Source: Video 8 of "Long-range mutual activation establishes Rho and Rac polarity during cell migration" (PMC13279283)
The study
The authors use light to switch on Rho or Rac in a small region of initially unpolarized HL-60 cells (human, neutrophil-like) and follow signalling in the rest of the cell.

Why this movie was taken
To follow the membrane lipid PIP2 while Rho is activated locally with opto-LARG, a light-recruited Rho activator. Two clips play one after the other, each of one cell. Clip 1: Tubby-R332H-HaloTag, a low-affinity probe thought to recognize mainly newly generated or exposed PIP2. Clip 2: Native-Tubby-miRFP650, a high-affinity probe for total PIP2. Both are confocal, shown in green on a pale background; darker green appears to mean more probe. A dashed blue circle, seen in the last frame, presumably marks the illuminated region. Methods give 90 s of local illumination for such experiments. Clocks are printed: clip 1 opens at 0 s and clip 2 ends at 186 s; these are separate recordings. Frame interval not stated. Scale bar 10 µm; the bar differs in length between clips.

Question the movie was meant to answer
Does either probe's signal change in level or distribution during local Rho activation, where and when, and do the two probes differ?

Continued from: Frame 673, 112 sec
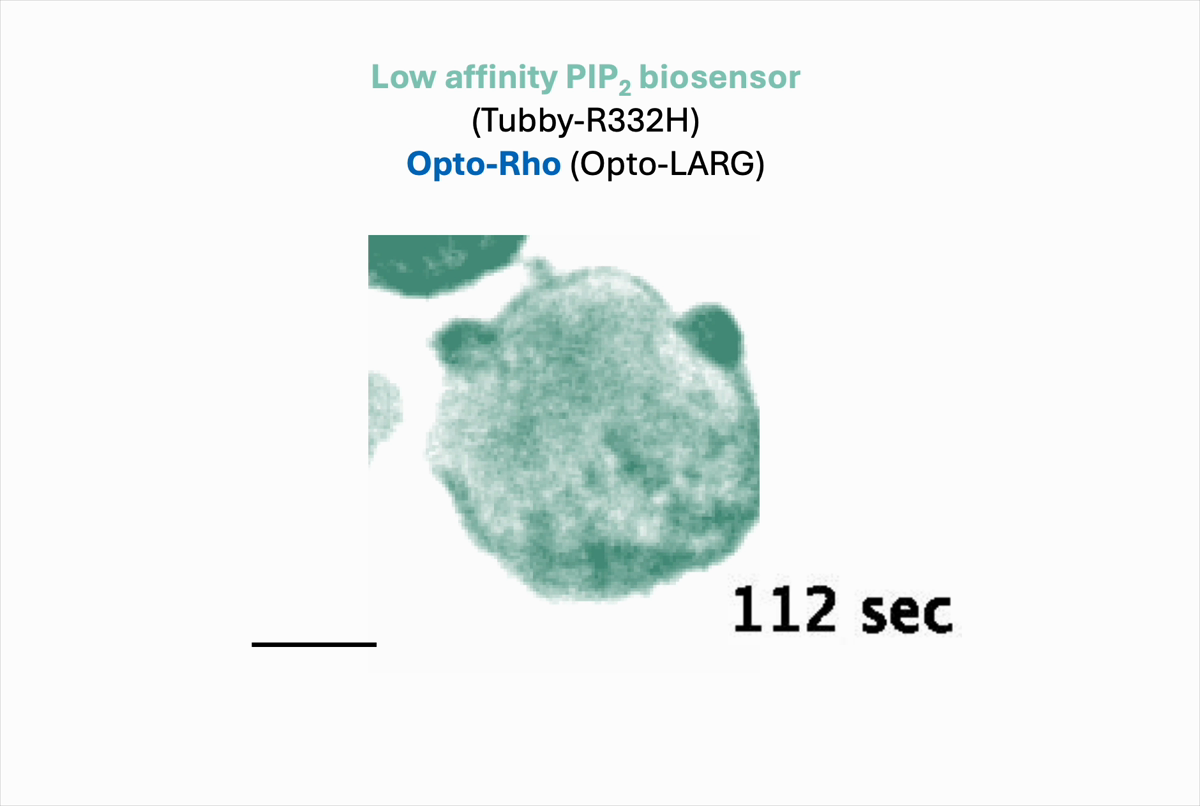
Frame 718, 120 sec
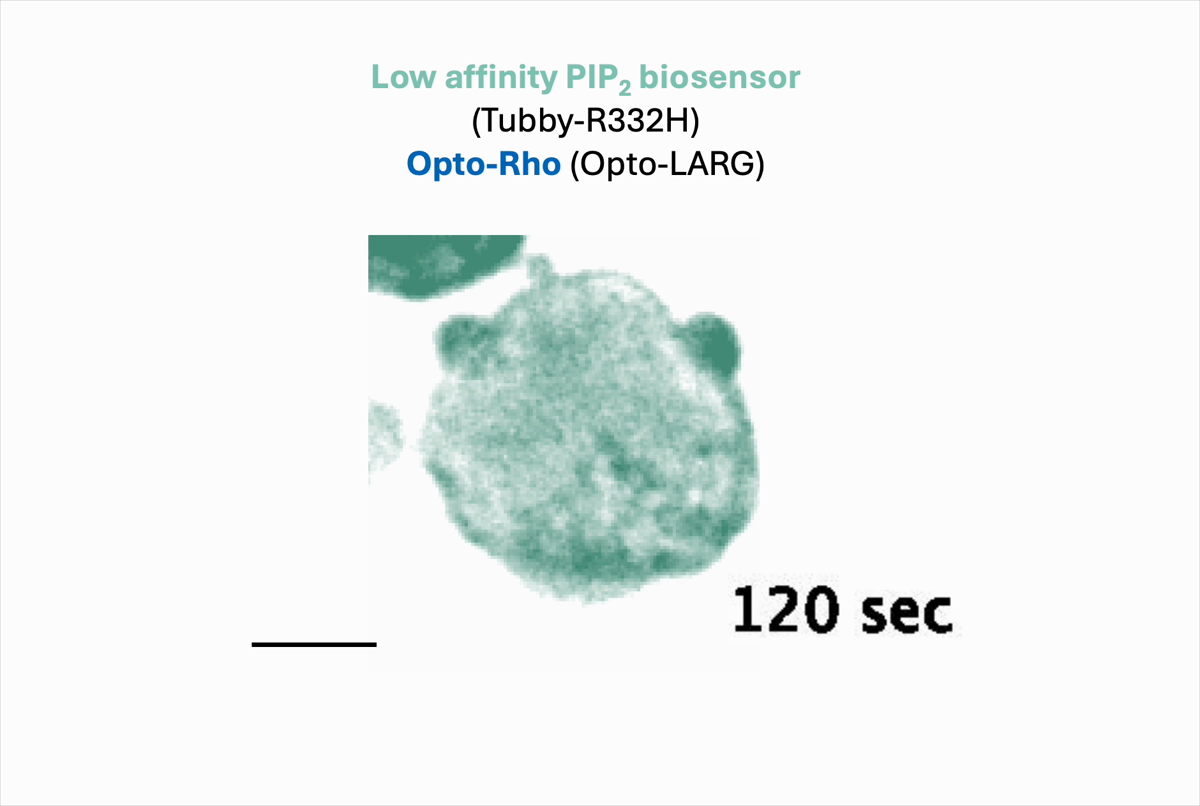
The contraction from the formerly lit side pauses while both blebs appear to be recovering, as expected if cortex is rebuilding beneath their membranes. By 116 s the more intensely labelled bleb shrinks from about 5.5 to under 5 µm and loses signal at its inner side. The other bleb turns mottled, probably because its cytoplasm is mixing with that of the body. The formerly lit margin gains no further ground: a pale, probably thin fringe extends beyond its probe-rich band, while the adjoining corner rounds in slightly. The cell shifts sideways by only about 0.5 µm, and its dome does not advance, so the polarity seen earlier is not strengthening.

Tubby-R332H still lines both flanks but more weakly outlines the dome, so the rim shows no growing, cell-wide rise in accessible PIP2. Signal falling as the blebs shrink favours thick cytoplasm there, though local PIP2 could also be falling. From 116 to 120 s the image is identical, probably a held final frame, so it does not show that the cell has become still.

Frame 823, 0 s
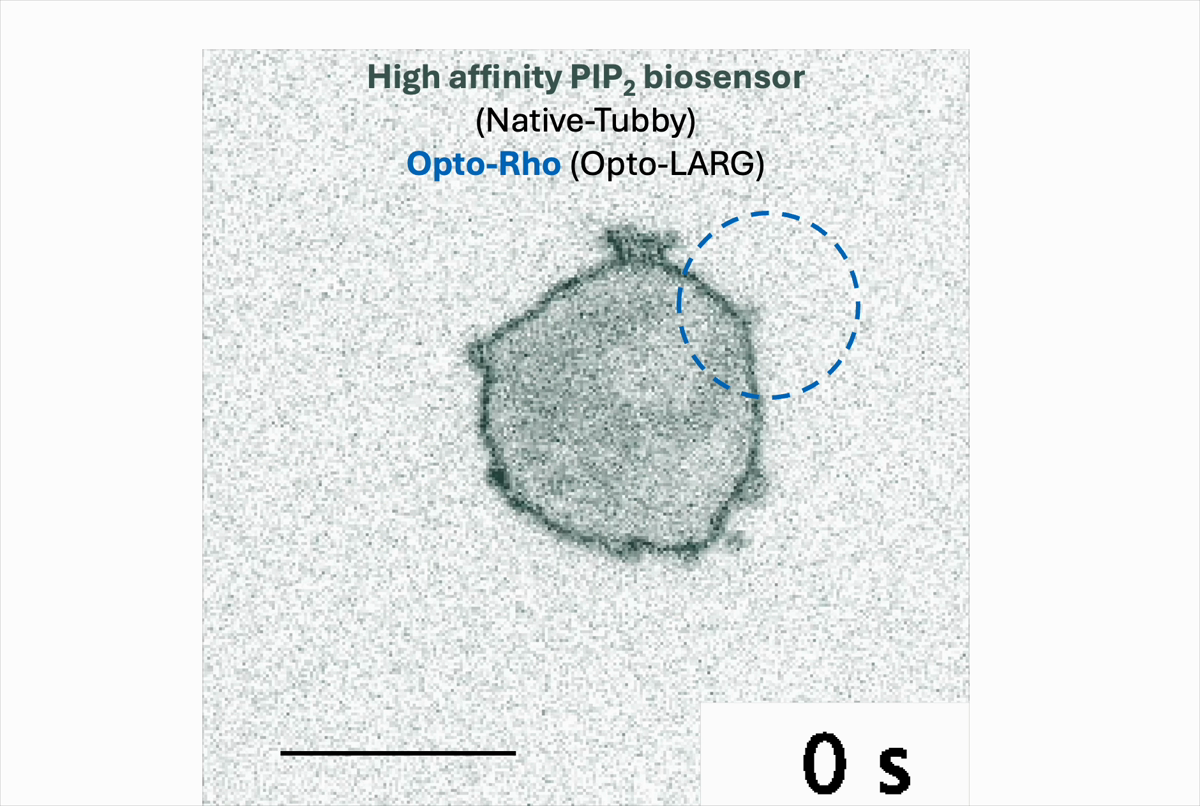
A second cell, carrying the high-affinity probe, now shows that PIP2 is present around its whole plasma membrane as the clip opens. Native-Tubby forms a nearly continuous rim, unlike the low-affinity probe. This fits tight binding to total PIP2, but the probes cannot be compared by raw intensity because cell, expression and focal plane may all differ. A sizeable pool also fills the interior, so some probe is unbound and could still be recruited; the paler central area may be nucleus or other organelles.

The cell is unpolarized and slightly polygonal. By its own bar it is about 12 µm across, half the width of the first cell, but the marked target is also half as wide (about 8 against 15 µm). One bar may therefore be misdrawn, and the two cells' sizes should not be compared. Its rim thickens at a ruffle tuft and several knobs, where folded membrane explains the signal without extra PIP2.

The target covers one corner beside the tuft, where the rim is no stronger than elsewhere. With the target already marked, this may be light onset or just before it.

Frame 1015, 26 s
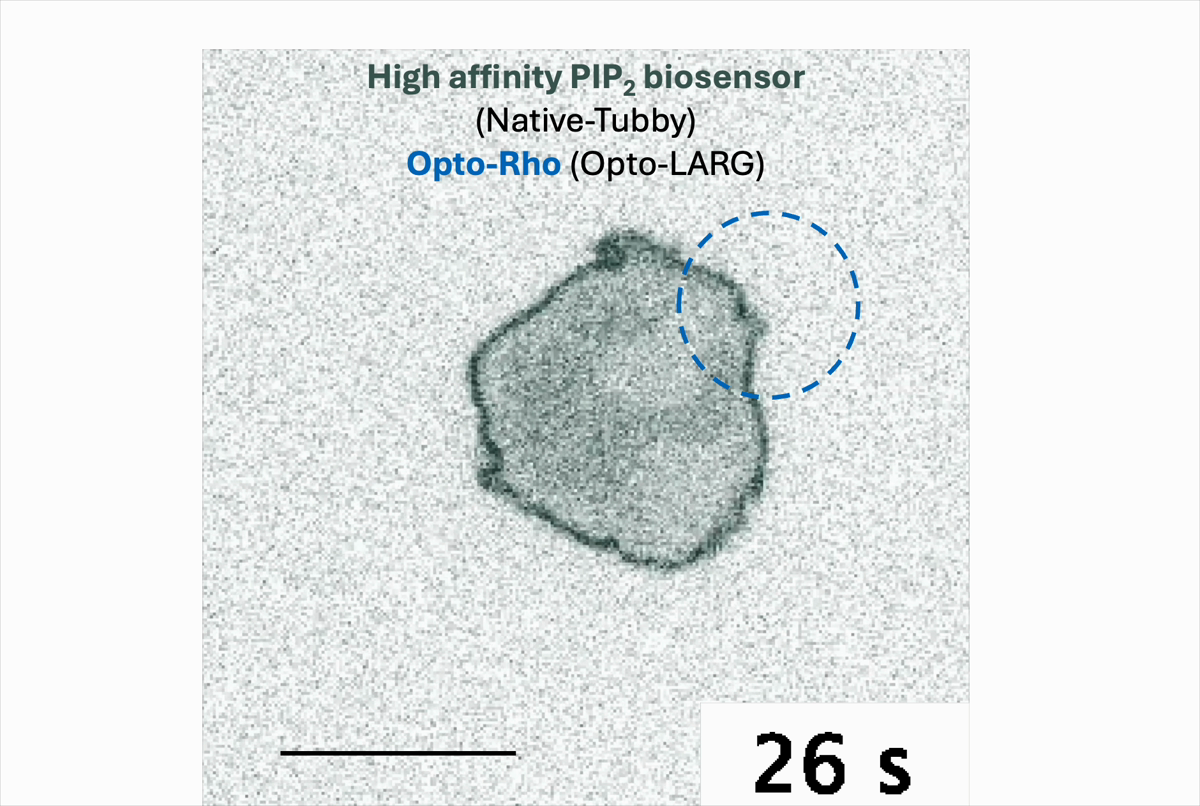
The second cell is remodelling its whole edge but has not yet formed a contractile rear at the target. By 26 s the lit corner is blunter: its side nearer the ruffle tuft lies about 0.6 µm further out with small knobs, while a shallow notch forms just beside it. Actin-driven ruffling still explains this better than ROCK-myosin contraction, though the notch could be an early local pull. Elsewhere, the ruffle tuft folds down into a compact knot by 16-26 s, one flank away from the target rounds outward, and the opposite side loses a corner knob and smooths.

Native-Tubby stays on a nearly continuous rim, so total PIP2 shows no obvious rise or loss in the target. Relative to the whole rim, the lit and smoothed opposite parts each change by only about 3%, too little to indicate PIP2 redistribution. Cytosolic probe shows no clear depletion. The target mark has been present throughout, so it does not date light onset.

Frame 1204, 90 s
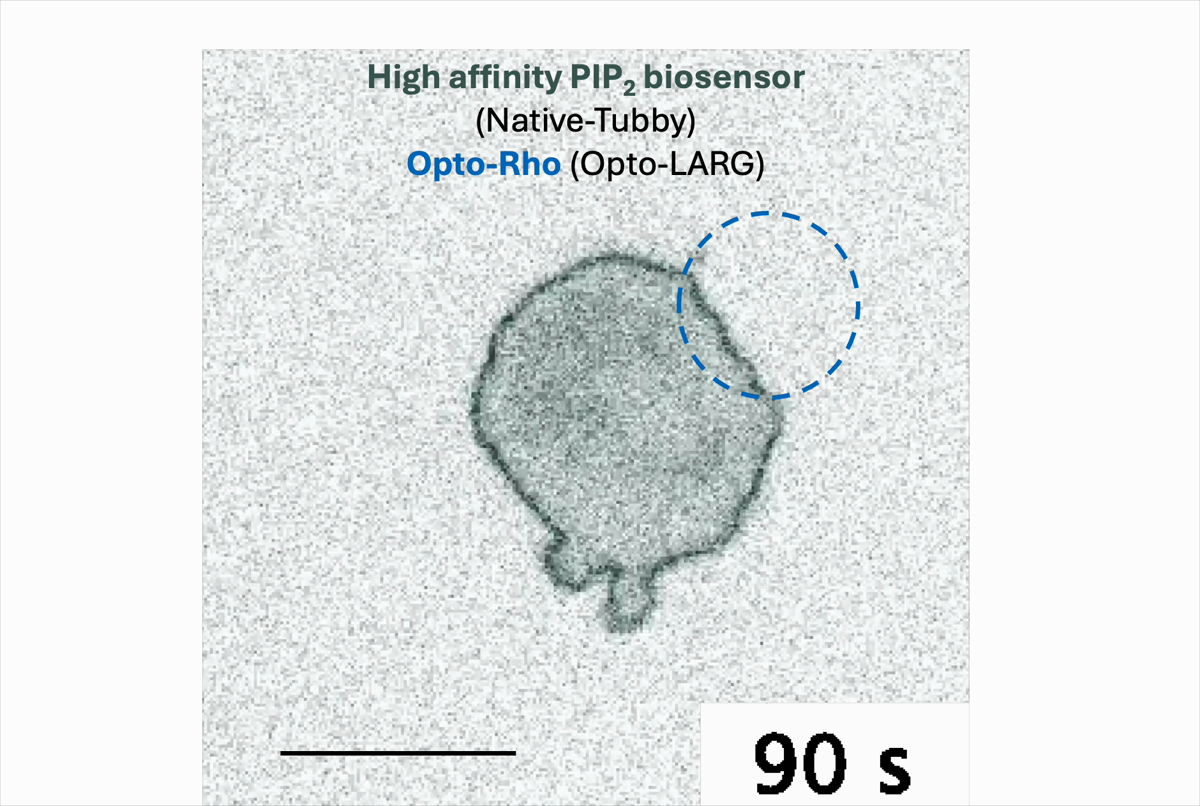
The second cell is now probably contracting where Rho is activated while blebbing at roughly the opposite end, repeating the broad pattern of the first. The lit corner loses its knobs by 38 s, then flattens steadily and withdraws about 1.5 µm by 90 s, as ROCK-myosin tension would do. Just beside the target, the flank juts out by about 0.7 µm. The ruffle tuft and other knobs also disappear, suggesting that protrusive activity falls across the cell.

One bleb appears by 58 s and a second between 68 and 72 s; at 90 s a neck visibly joins the second to the body. The first bleb comes when much of the lit withdrawal is done, so contraction probably raises pressure that escapes where membrane-cortex attachment is weakest, although local PIP2 or ERM loss is not shown.

Native-Tubby lines both blebs around paler lumens, so their membrane retains PIP2. The lit rim thins as its folds flatten and looks weaker than the opposite flank, but it was slightly weaker from the start and keeps nearly the same share of the whole rim's signal, so there is no evidence of local PIP2 depletion. The cytosolic pool shows no clear shift to membrane.

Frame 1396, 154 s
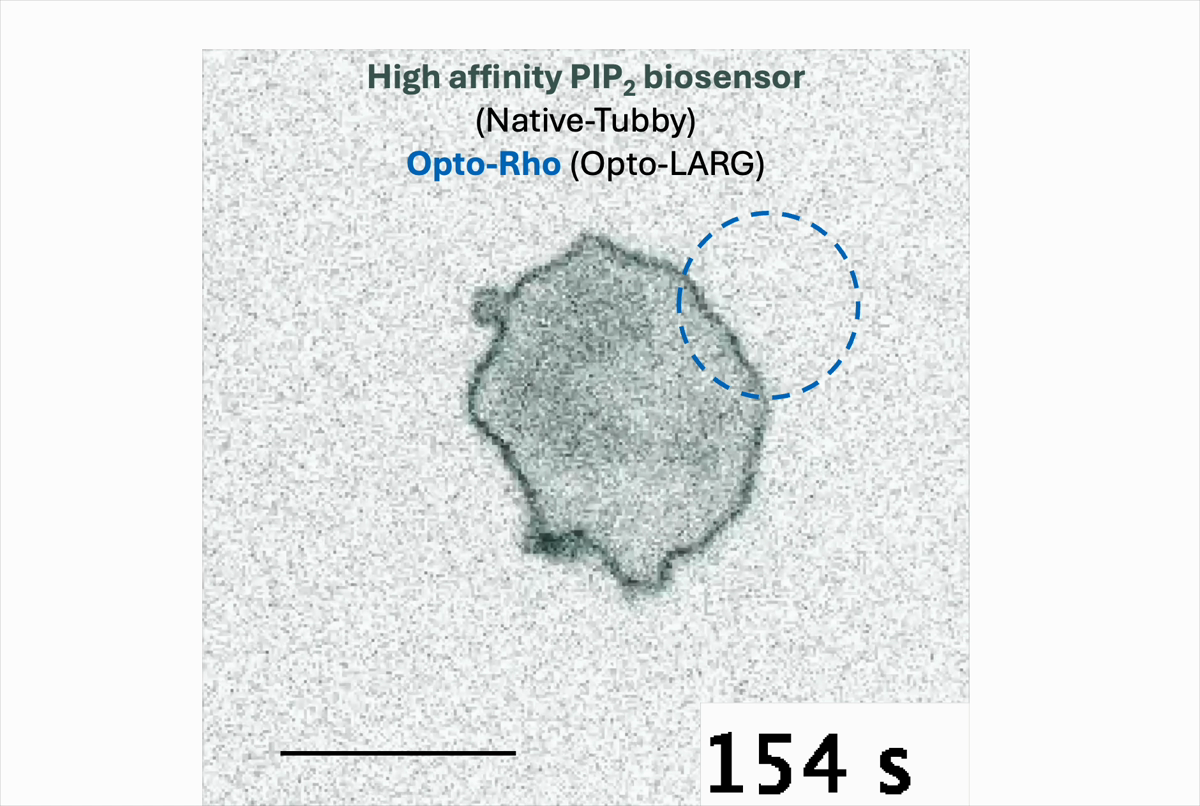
The second cell is rebuilding cortex beneath its first blebs while its contraction at the target stalls. A small third bleb joins the other two by 94 s. The narrow-necked one then broadens, and by 122 s these two flatten into a shared margin that ends as a short point. The remaining bleb shrinks into a dense, crumpled knot by 154 s, probably as new actin and myosin pull slack membrane back in. Blebbing has not stopped: a new bleb shows faintly on the flank across from the target at about 126 s and is about 1.5 µm across by 154 s.

Protrusion also returns briefly beside the target. A small knob grows from about 96 s where the ruffle tuft had been and is drawn into a pointed corner by 154 s. The lit margin stays flat to about 110 s, then bows out by only about 0.3 µm while the corner beside it draws in. Falling Rho activity after the light ends would explain this, but the target mark persists, so timing is uncertain.

Native-Tubby still lines the whole edge. The lit rim remains somewhat thinner than the opposite flank, suggesting at most a modest PIP2 asymmetry; the dense knot probably reflects folded membrane.

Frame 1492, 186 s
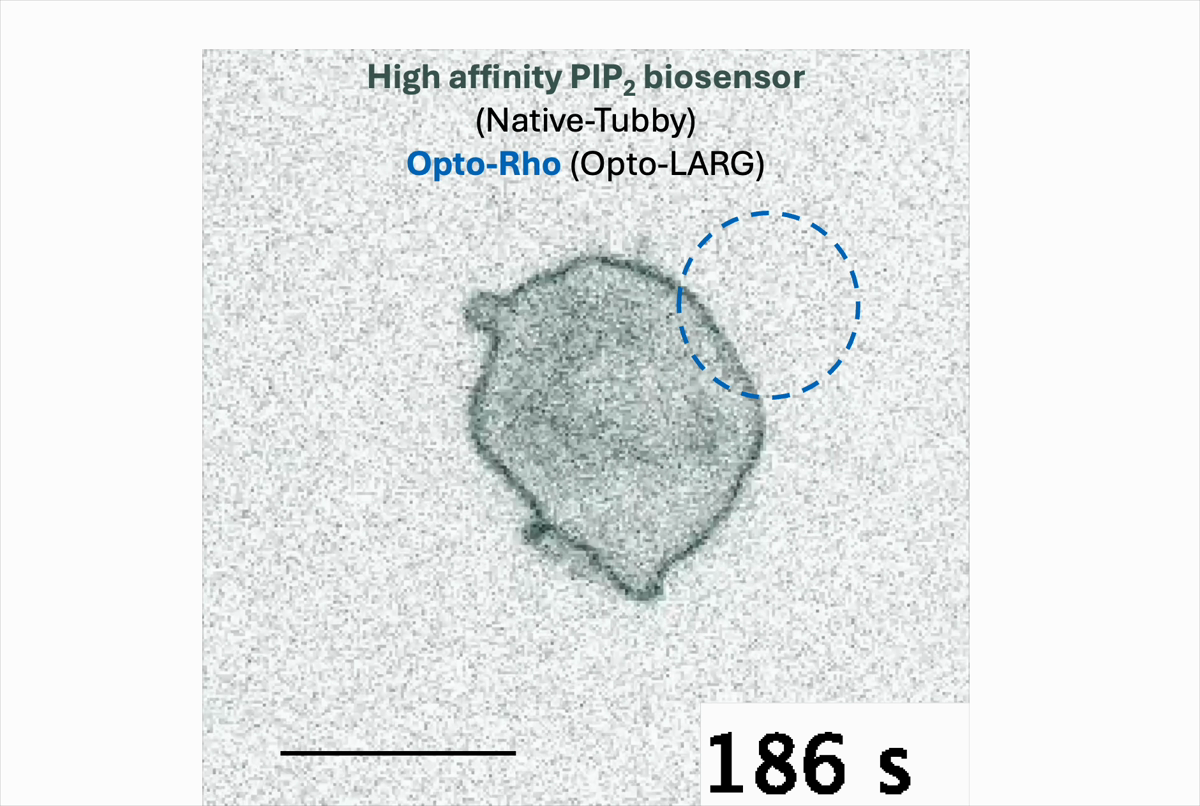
The second cell is rounding into a smooth, apparently tension-bearing outline as its earlier blebs resolve, and it never forms a stable contractile rear at the target. The notches on either side of the short point fill out by about 174 s, leaving straight flanks that taper to it; cortical tension between a few remaining attachments would do this. The crumpled knot shrinks, while a weakly labelled film appears outside the new rim and has largely faded by 186 s, probably collapsed bleb membrane slightly out of focus. The bleb on the flank persists at about 1.5 µm. The pointed corner near the target lowers by nearly 1 µm, and the gently bowed lit margin draws in by only about 0.4 µm, together with the flank beside it.

Native-Tubby lines the whole edge, although the rim as a whole has dimmed by nearly a fifth, probably from bleaching at least in part. The lit rim is now about 10% weaker than the typical rim, against 2% at the start. So small and late a difference could come from membrane flattening or tilt, and does not establish a local PIP2 loss. Total PIP2 therefore shows no clear Rho-linked change, whereas Tubby-R332H varied more, mainly in the opposite blebs and along a retracting edge. Different cells, thickness and focus leave a specific change in accessible PIP2 unproven.

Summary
In HL-60 cells, Rho drives ROCK-myosin contraction, while PIP2 helps attach membrane to cortex and supports protrusive signalling. Both cells responded at the lit site and far from it. In clip 1 the target appeared at 12-14 s. Blebs swelled obliquely opposite it from 24-26 s, a bleb spread into a large cap at 42-46 s and dimmed from 62 s, and further blebs followed at 74 and 86 s, then shrank. The lit edge retracted at 60-66 s, re-extended by 78 s, and withdrew about 2.3 µm at 92-112 s, after the mark had gone, while the far end advanced about 2 µm. In clip 2 the lit corner lost its knobs, flattened and withdrew about 1.5 µm by 90 s. Blebs formed roughly opposite at 58 and 68-72 s and mostly resolved by 154-186 s. The probable sequence is tension, rising pressure, release where membrane attachment is weak, then cortical repair, although in clip 1 the first blebs preceded visible retraction. Neither cell was seen to establish lasting polarity. Distances use the printed bars; clip 1's may be up to twofold too large, since its target measures 15 µm against 8 µm in clip 2.

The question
The movie answers this partly. Tubby-R332H changes level and distribution: its strongest signal is opposite the light, in blebs and the bleb cap (26-36 s, 42-66 s, 74-112 s), and it fades as each bleb recovers. A weaker band follows the retracting lit edge from 62 s, about 1.3-1.4 times the level at the cell centre, later extends along one unlit flank, and weakens by 112 s. Native-Tubby stays on a nearly continuous rim (26, 90, 186 s), with no clear total change; the lit part is at most 10% weaker, and only late. This contrast fits more new or exposed PIP2 far from Rho without a large change in the total pool. One cell per probe, cytoplasmic thickness, focus and blebs at the display limit leave that unproven.

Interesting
First, both cells blebbed roughly opposite the Rho site. The study's two companion movies with the same activator (Videos 6 and 7) show this too, with the Rac sensor raised and ezrin weak in the far blebs. In endothelial cells Rho activates ERM proteins where it acts, before myosin [PMC11378911], so the target may be held while the far side gives way. I am fairly confident of the pattern, less of the cause. Test with repeated targets and unlit controls, myosin inhibition, and ERM, actin and membrane-tension imaging.

Second, Tubby-R332H mostly filled the clip 1 blebs, whereas Native-Tubby lined paler lumens in clip 2. The filling reaches the display limit, which would hide a rim, and one fading bleb at 40 s did show a rim around a paler lumen. Clip 1 blebs may be thick, organelle-free cytoplasm, or may gain accessible PIP2. In migrating cells of the same study (Video 9), this probe is also strongest toward the front. I am confident of the enrichment, but not that it reflects lipid. Co-express both probes with a cytosolic and a membrane marker, take z-stacks without saturation, and include a PIP2-binding-dead Tubby.

Third, ruffles and knobs declined across the second cell by 90 s, well beyond the target, although one knob regrew beside it from 96 s before the cell became smooth and tapered. Raised tension or spreading Rho activity could suppress protrusion. My confidence is low to moderate, since spontaneous rounding is possible. Test with Rho and Rac biosensors, tension measurements and unlit cells.

